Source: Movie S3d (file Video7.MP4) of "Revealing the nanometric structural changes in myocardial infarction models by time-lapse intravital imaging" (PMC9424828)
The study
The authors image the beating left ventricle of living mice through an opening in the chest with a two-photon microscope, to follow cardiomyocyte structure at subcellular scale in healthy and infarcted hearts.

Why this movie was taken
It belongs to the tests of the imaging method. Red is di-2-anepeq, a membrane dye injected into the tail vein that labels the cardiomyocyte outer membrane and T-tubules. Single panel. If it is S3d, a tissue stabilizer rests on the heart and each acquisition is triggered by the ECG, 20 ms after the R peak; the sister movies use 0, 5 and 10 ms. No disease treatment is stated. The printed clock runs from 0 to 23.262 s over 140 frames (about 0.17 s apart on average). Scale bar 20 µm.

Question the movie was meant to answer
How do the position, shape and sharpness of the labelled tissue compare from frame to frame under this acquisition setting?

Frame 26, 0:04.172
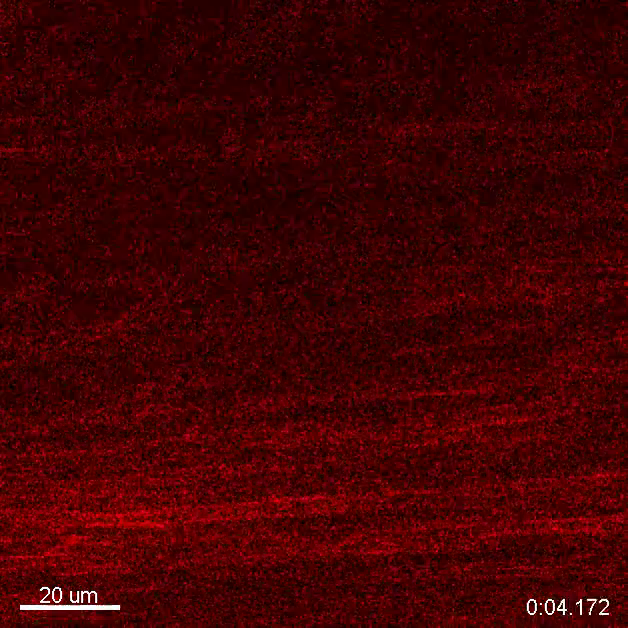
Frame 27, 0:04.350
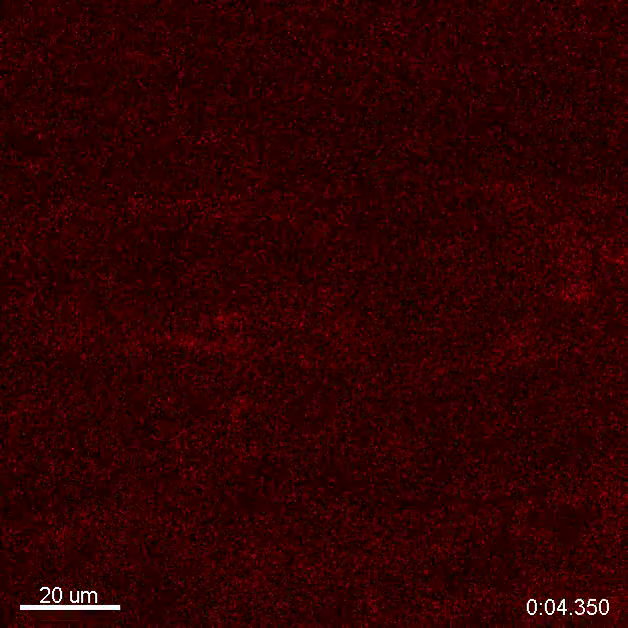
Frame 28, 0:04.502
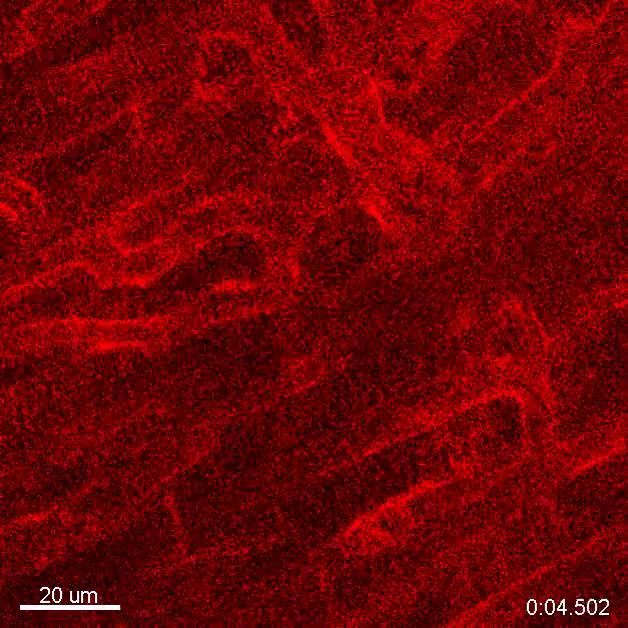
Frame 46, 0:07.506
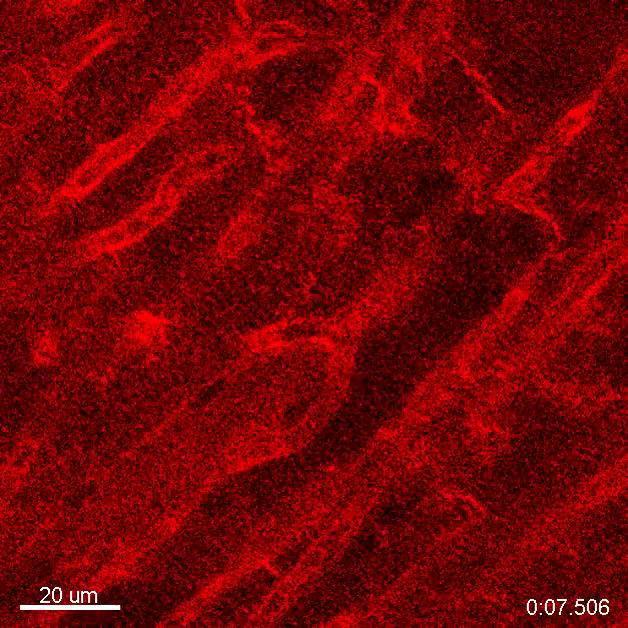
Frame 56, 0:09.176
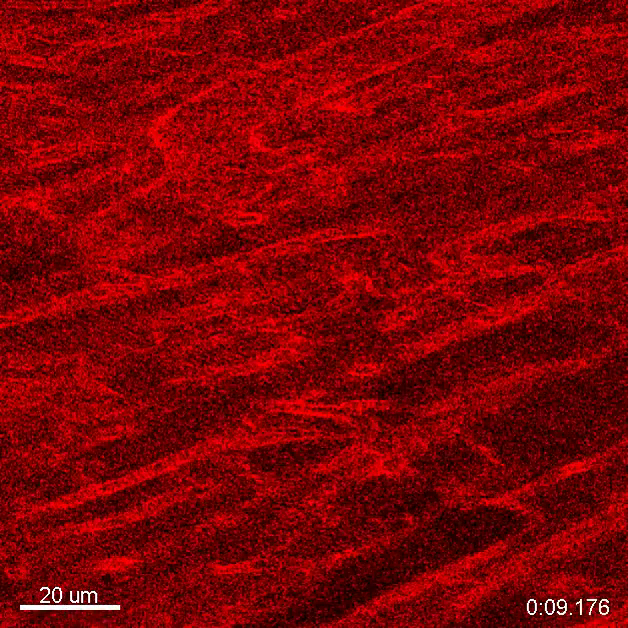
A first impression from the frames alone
Stereotyped excursions of constant length at irregular intervals, separate from the 2 Hz step. Seen: labelled membrane almost vanishes at 4.172, 9.346, 14.032 and 18.392 s, each time for two acquisitions, and returns about 0.33 s after the first lost view. The intervals vary (5.2, 4.7, 4.4 s, then none for 4.9 s). Excursions begin at different points of the three-acquisition step cycle, which keeps its phase throughout. The opening view resembles the early recovery views at 9.846 and 14.526 s, so another excursion probably ended just before the movie. Inference: an all-or-none event with fixed duration and loose timing suits an autonomous drive, such as gasps or spontaneous diaphragm efforts under anaesthesia, better than beating of two clocks. A periodic ventilator sigh or an arrhythmic beat cluster is still possible.

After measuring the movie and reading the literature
Imaged heart jumps out of view, perhaps gasps
About every five seconds the beating heart jumps out of the microscope's view for roughly a third of a second and then creeps back over several seconds; the animal making its own brief breathing efforts is the likeliest cause, but this was not tested directly.

The cause of these events was not tested: no airway pressure, EMG or ECG comes with the movies, and my test of locking to the ventilator failed through aliasing. What follows separates what is seen from what is inferred.

Seen. In Video7 the red signal collapses at four pairs of frames and nowhere else. Tissue returns 0.33-0.34 s after each first dark view. The apparent constant length reflects one view per heartbeat: one of the four events already displaces the preceding frame and so spans three views, and sister movies show one to three low views. In 4 of 4 events the wall then creeps back about 40 um over several seconds along nearly the same curve, and the opening frames lie on it, so another event had just ended. The same dropouts occur in 3 of 3 comparable sister movies: 19 events in four recordings, 15 intervals of 4.88 s on average, SD 0.48 s. They are thus fairly regular. The fields look related, so this may be a single mouse.

Against two rivals. Mean trigger interval is steady across 4 of 4 events, within a jitter of about 25 ms, which makes ectopic beats unlikely. The four movies have different trigger periods but similar event intervals, which argues against beating of two clocks. A counted ventilator sigh does not fit intervals of varying cycle number, but the ventilator rate is nominal and a looser setting remains possible.

Inferred. In 6 of 9 four-second ECG traces in Supplementary Figure S2 there is a burst of fast noise with a baseline dip, about 0.2-0.35 s long, without visible change in beat spacing. This looks like brief muscle activity, and one per 6 s is near the rate of the image losses. But two traces have none, one is doubtful, one may show a gap of only 2.4 s, and S2 is not the recording of these movies. The animals had isoflurane and buprenorphine, with no relaxant mentioned. A spontaneous inspiratory effort pulling the heart off the focal plane is my best reading, about 70%.

The paper text I read does not describe the dropouts and calls gated images stable. Supplementary Figures S3 and S4 bear on this experiment and remain unopened as images. The nearest paper opened, PMC6079295, already reports and excludes signal loss with ventilator inspiration. What is left is a technical point about four movies: ECG gating did not remove a slower motion, probably breathing effort. It says little new about the heart.

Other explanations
Ventilator sigh or setting, about 12%: against a counted sigh, intervals span 8.7-11.8 cycles of a nominal 0.5 s ventilator, and 8.1-11.5 of the fitted periods; but the 0.5 s rate comes from the infarct surgery protocol, not from these movies, and fitted periods were 0.514-0.548 s. A loosely timed setting is not excluded.
Other muscle twitch, about 6%: would also give an EMG-like burst.
Stage, objective, operator or shutter, about 5%: most dark frames still hold sheared tissue streaks, recovery is smooth, and the events recur in 4 of 4 movies.
Ectopic beats, about 4%: trigger timing is steady in 4 of 4 events; small shifts below the jitter are not excluded.
Beating of heart trigger and ventilator, about 3%: mean trigger period is 167, 162, 173, 173 ms in the four movies, which should change the beat interval greatly, yet events stay near 5 s.

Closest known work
PMC6079295 (Jones 2018, passages opened) is the nearest. Same: two-photon imaging of the beating, ventilated mouse heart with a stabiliser; ECG and ventilator pressure recorded; a fluorescence drop with inspiration, with 25-50% of the respiratory cycle excluded. Differs: that drop follows the ventilator cycle; no slower separate events in the passages read. Left as new: only the roughly 5 s dropout with slow creep in ECG-triggered frames, and its possible trace in the trigger ECG.
PMC6207786 (rat, suction stabiliser, passages opened): names cardiac and respiratory motion; no such events in the passages read.
Not opened, listings only: PMC4428079 (motion-artifact-free heart microscopy), PMC4940771 (spontaneous effort during ventilation), PMC8493718 (isoflurane and breathing in mice). Four searches in all, so absence in print is weakly tested.

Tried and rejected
Ventilator period from image similarity: 0.548, 0.519, 0.535, 0.514 s with weak r (0.37, 0.39, 0.27, 0.18), aliased with three heartbeats. Onset phase resultants 0.66, 0.19, 0.56, 0.25 (n=4, 5, 4, 5) show neither locking nor independence; the values of 0.66 and 0.56 do not favour independence. Template tracking fails in the dark and first recovery frames (r mostly below 0.2), so peak displacement and depth direction are unknown. Video1 and Video3 were not informative. The first reader's claim that varied step phase shows an autonomous drive is not established, because onset is uncertain by a third of a cycle.

